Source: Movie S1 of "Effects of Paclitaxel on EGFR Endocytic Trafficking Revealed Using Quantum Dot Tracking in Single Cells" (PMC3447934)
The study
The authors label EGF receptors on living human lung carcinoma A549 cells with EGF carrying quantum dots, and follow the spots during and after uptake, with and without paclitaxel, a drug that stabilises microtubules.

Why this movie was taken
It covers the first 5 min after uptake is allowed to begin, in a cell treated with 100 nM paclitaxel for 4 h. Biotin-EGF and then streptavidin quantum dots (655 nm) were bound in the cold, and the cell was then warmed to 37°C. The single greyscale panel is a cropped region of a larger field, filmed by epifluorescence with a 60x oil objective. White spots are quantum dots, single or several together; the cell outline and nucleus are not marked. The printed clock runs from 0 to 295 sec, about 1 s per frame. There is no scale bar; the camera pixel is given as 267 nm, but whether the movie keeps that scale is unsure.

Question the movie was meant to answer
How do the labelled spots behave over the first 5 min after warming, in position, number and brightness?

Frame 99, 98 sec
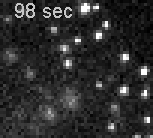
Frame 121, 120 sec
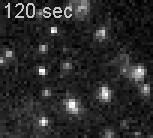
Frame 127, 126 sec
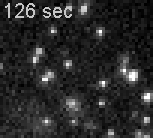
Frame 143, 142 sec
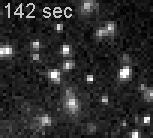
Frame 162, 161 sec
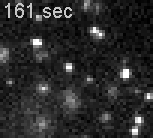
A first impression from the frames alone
The longest and fastest displacements mostly point the same way, toward the left side. Seen, if identities hold: the moves at about 71-74, 109-110, 123-129, 152-155, 185-189, 194-195, 234-235 and 275-277 s all end left or lower-left of where they began. Three of the fastest (123-129, 185-189, 275-277 s) cross the same lower-left half of the crop. The notes judged each move alone and concluded that no shared movement appeared. The slow majority shows none, but the rare fast class may. Known: microtubules are polar, so dynein or kinesin would give such a bias and free diffusion would not. Inference: a few carriers share a polarised array or paclitaxel bundle while most label stays local. Against this, about 1.7 µm after 48 s and about 1.9 µm by 288 s go the other way, and neighbouring spots allow identity swaps.

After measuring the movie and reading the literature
Fast receptor jumps lean toward the cell interior
In one paclitaxel-treated lung cancer cell, 29 of 41 quick jumps of labelled receptors went left, roughly from the cell edge toward its interior, which fits the ordinary inward traffic of early endosomes although the inward direction itself could not be proved here.

Endosomes carrying freshly bound EGF receptor make occasional quick runs on microtubules, often from the cell edge toward the centre. The first reader saw that the longest, fastest moves in this crop tend to go left, and asked whether polarised tracks lie behind it.

The lean is present but modest, and depends on how movement is measured. The movie is a 51x46-pixel field enlarged threefold, with no repeated frames and no net drift. Displacements over 3 to 8 seconds show no bias at all. Brief jumps above 3 pixels (0.8 µm) in one second do. With a strict rule (one spot vanishes, one new spot appears nearby, no other candidate), 33 of 45 jumps go left, or 29 of 41 separate runs. The same rule on wrongly paired frames gives about half. Jumps that could be swaps or blinking are balanced, 22 of 42, while clean ones are 37 of 44 left. Chains of three or more frames go left in 13 of 17 cases; across sixteen settings the direction holds, but only nine reach significance. All three longest chains run left, at 0.9 to 1.4 µm/s. Six of the reader's eight moves are recovered automatically; the other two were seen by eye.

Figure 1A supplies the orientation the reader lacked. The boxed area is at the upper-right margin of the cell, so left and lower left lead inward. This makes inward transport the likeliest reading, but the direct test falls short: on the estimated bearing to the cell centre, 26 of 41 runs are inward, p=0.12, and only one of sixteen chain settings is significant. A more horizontal local track fits as well, the more so because the lean lies mainly in the lower half of the crop, 28 of 36. Seen: a leftward majority in one cell. Untested: motor, microtubule polarity, any effect of paclitaxel. No labelled microtubules, inhibitors or untreated movie at this frame rate exist here; companion movies are too sparse or lack a cell reference.

The paper reports inward movement early in trafficking, measures it with its endocytic ratio, and shows one of these leftward runs in Figure 1E; it plots no angles. The nearest known work shows dynein driving most long inward endosome movements, and EGF endosomes carried to the perinuclear region within ten minutes. What remains new is an angle count from a single treated cell. The finding is probably ordinary inward traffic, seen in a crop whose left side faces the cell interior.

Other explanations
1. A local track or peripheral microtubule bundle, not radial: about 15%. For: the axis is nearer horizontal than 210 deg (broad maximum 120-195 deg); 28/36 events starting in the lower half go left against 5/9 in the upper half; paclitaxel makes peripheral bundles in other cells (Fig 2D). Against: nothing; no microtubules were imaged here.
2. Identity swaps, blinking neighbours or chance in a small sample: about 12%. For: bias fades in multi-second windows and some chain settings. Against: ambiguous jumps are balanced (22/42), clean ones 37/44, wrong-frame controls near half; the 123-129 s run is followed by eye.
3. Actin-driven movement or retrograde flow: about 6%. For: the authors find early aggregation blocked by cytochalasin D and not by nocodazole (Fig 1B). Against: flow should carry resident spots, whose mean step is about zero.
4. Stage or cell drift: under 2%.
5. Side-edge selection: small; 21/27 matched steps away from those edges go left.

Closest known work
PMC3167862 (opened), nearest: early endosomes in HeLaM and RPE cells; dynein drives 85-98% of long inward translocations; it also cites the group's earlier 1 frame/s work on EGF endosomes. Same: long fast inward class. Differs: GFP-Rab5, no paclitaxel in the passages read, many more tracks, motors tested.
PMC7889693 (opened): EGF endosomes with APPL1 move to the perinuclear region by dynein within ten minutes. Same ligand and time window. Differs: HeLa, light-sheet.
PMC7737607 (opened): dynein and KIFC1 in retrograde early endosome transport. Differs: endothelial cells, no EGF in the passages read.
PMC3447934 (source, opened): net inward movement and one leftward fusion run; no angles.
Left as new: only run angles from one paclitaxel-treated cell. Two searches on paclitaxel and endosome direction found none, which is not proof of absence.

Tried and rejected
Displacement windows of 3-8 s: no bias. Registering the crop onto S2 and S3 by template matching at five scales and flips: no match (best mean correlation 0.19). Image correlation: failed its injected-mover control. Onset after 60 s (4/8 before, 25/33 after): chosen after seeing the data, not claimed. Chain settings varied 16 ways: direction stable, significance not.

